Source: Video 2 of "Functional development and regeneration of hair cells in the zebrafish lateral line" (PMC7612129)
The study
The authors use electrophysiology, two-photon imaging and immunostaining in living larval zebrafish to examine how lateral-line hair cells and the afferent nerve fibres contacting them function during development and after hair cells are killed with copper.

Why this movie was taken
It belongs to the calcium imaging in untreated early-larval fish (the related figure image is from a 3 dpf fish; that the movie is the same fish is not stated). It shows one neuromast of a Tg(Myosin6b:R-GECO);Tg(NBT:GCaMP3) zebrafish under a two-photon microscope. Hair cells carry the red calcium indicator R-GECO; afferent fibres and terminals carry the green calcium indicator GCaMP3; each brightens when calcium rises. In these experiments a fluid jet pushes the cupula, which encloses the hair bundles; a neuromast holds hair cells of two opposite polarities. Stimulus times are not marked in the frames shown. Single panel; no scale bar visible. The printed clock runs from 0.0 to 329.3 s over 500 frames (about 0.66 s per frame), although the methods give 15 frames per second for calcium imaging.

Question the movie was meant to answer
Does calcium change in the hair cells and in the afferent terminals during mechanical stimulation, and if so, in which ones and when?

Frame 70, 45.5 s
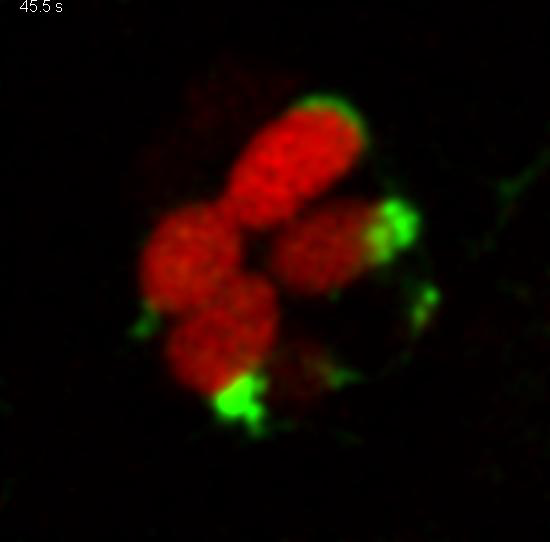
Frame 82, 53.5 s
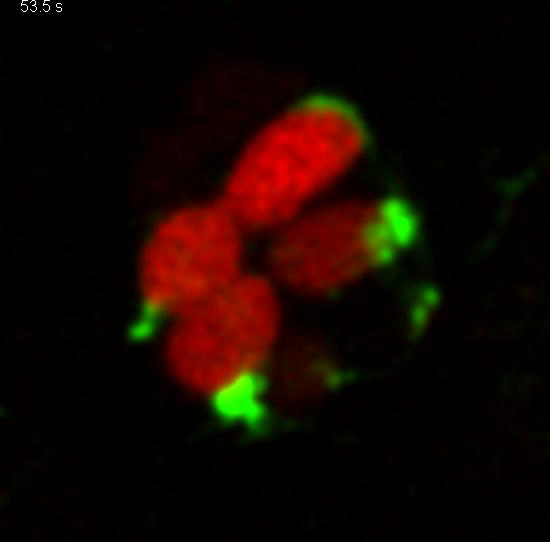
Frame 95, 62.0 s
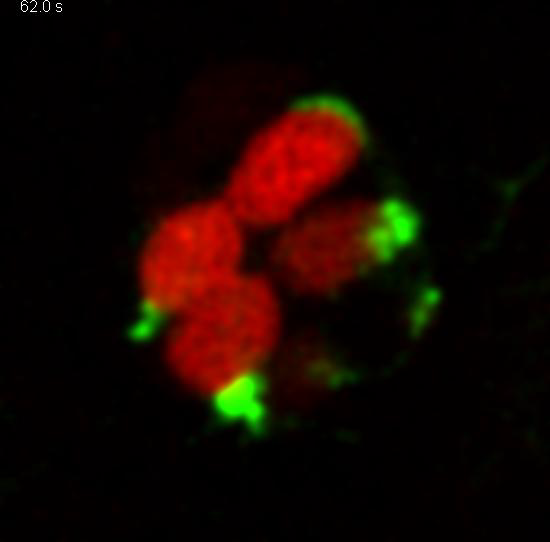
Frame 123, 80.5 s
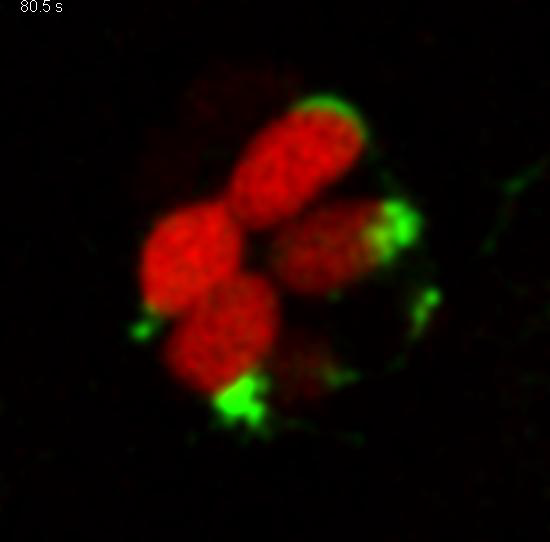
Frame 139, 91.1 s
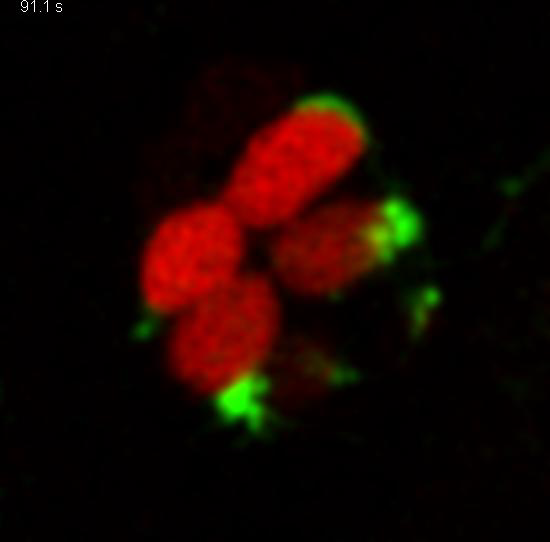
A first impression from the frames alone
An early, brief GCaMP3-channel tint inside the two excited hair-cell bodies, before R-GECO peaks. Seen: in the close-ups the two excited bodies look mixed (red plus some green-channel signal) at 45.5-53.5 s and 206.6-216.5 s, whereas near the R-GECO peaks (80.5 s, 239.6 s) they look almost purely R-GECO. The notes treat GCaMP3 as purely afferent and do not explain this. The tint seems to follow the time course of the endings, not of R-GECO. Inference: it could be weak GCaMP3 expression in hair cells, afferent membrane above or below the cells, or out-of-focus light from the bright terminals. If hair cells carry some GCaMP3, part of the apparent terminal lead over the cell bodies would be an indicator difference within one cell, and the presynaptic/postsynaptic reading of each channel would need correcting. The judgement is by eye on a composite and needs measurement.

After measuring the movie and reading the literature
Faint green flash inside one stimulated hair cell
When the sensory cells are pushed one way, a weak green glow meant to come only from nerve endings also spreads across one hair cell, and more faintly its neighbour; it follows the nerve endings rather than the cell's own red calcium signal, so it is more likely stray nerve-ending light than a signal of the hair cell, though this was not tested.

What could not be tested comes first: there is one movie, one plane, display values clipped at black, and no fish with either indicator alone. The tint is measured; its cause is inferred.

Hair cells here should be red and nerve endings green. The first reader saw a green tint inside two hair-cell bodies early in two responses. It is there, strongly in 1 of 4 clear cells and weakly in a second, in 2 of 2 responses. Away from any ending, the left cell's green rises from 3.7 to 10.7 and from 4.3 to 9.9, against a null SD of 0.35; the neighbour's rises by 3.0 and 2.5. Nothing happens in the left cell in the 2 opposite responses. The tint starts about 20 frames before the cell's red half-rise and falls with the endings while red stays high.

Red leaking into green is unlikely: the reddest cell has least green, and the right cell's red rises 34-41% without a clear green response. Sideways glare is less cleanly excluded. Dark ground beside the cell does not brighten, but it is clipped; the neighbour, at equal distance nearest the left ending, rises far less than the left cell, though farther out the difference is small.

Two main sources remain: nerve processes just above or below the cell, or a little GCaMP3 in the hair cell. For nerve light: ending traces explain 95% of the left-cell tint and own red adds nothing; across three cells with similar red responses the tint differs nearly tenfold; own red lacks a fast part, although the two indicators have matched kinetics in neurons; even the top cell gains a little green while its red falls. Against it: the tint and resting green broadly fill the cell's oval, the tint grows towards the interior, and the two responses' size ratio in the body (0.79) matches neither ending alone (0.66, 0.95) nor own red (0.91). A fast GCaMP3 pool beside slow, perhaps nuclear, R-GECO would also fit the left cell, whose red resembles a leaky integral of its green. I give nerve light 50% and hair-cell GCaMP3 30%.

The paper treats GCaMP3 as afferent and plots endings only; Fig. 5's legend notes how hard it is to hold cells and endings in one plane. Fig. 5 also suggests the movie lasts about 33 s, so 20 frames is about 1.3 s. The nearest opened study, PMC5895622, used the same two-colour design with another promoter. The paper's conclusion that both sides respond is unaffected. A z-stack would test for nerve processes at the cell, and DNQX should abolish nerve light but leave hair-cell light.

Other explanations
1. Weak GCaMP3 in the hair cells, about 30%. FOR: cell-shaped resting green in 3 of 4 bodies; left-cell red fits a leaky integral of its green (R2 0.966, tau 45 frames; terminal green gives 0.946). AGAINST: right cell silent in green in 2 of 2; own red lacks the fast part. Survives if GCaMP3 samples a fast pool while R-GECO light is mostly slow (for example nuclear); red at the right cell's base does rise earlier than mid-body (193 against 211).
2. Scatter or wide glare from terminals, about 8%: dark ground does not rise, but it is clipped; the neighbour at equal distance rises less, yet at 75-100 px the gap is small. Not fully excluded.
3. R-GECO bleed into green, about 2%: the reddest cell has least green.
4. Encoding or display crosstalk, about 3%: it would follow red in every cell and does not.
5. Another GCaMP3-bearing cell or efferent membrane, about 7%; efferents are reported unaffected by cupula stimulation (PMC7612133).

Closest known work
Nearest: PMC5895622 (opened, passages): RGECO1 in hair cells with GCaMP6s in afferents (SILL1 enhancer), same two-colour design; afferent responses reduced by DNQX; no body tint in the passages read; different afferent promoter. PMC7612133 (opened, passages): same lab and nbt:GCaMP3 line, called panneuronal; terminal ROIs. PMC3589694 (opened, passages): RGECO and GCaMP3 kinetics similar in neurons, not hair cells. Searches for NBT or elavl3 indicators in lateral-line hair cells gave no direct report. Left as new: only the caution that, in this line and movie, green over a cell body carries an afferent-like signal.

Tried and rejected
Secure lead of body over terminal: 2-5 frames over the left terminal, but the lower-left terminal starts as early. Green rim from nuclear exclusion of GCaMP3: hinted in single sectors, but the depth profile rises inward. Red bleed-through and codec crosstalk: rejected by the top and right cells. Lateral scatter: first judged excluded from dark ground; downgraded to unlikely after finding that ground is clipped. Response-size ratio as a source test: did not match any single source. Green-to-red leak: about 0.07 at the outer left terminal, too small to matter for body red.

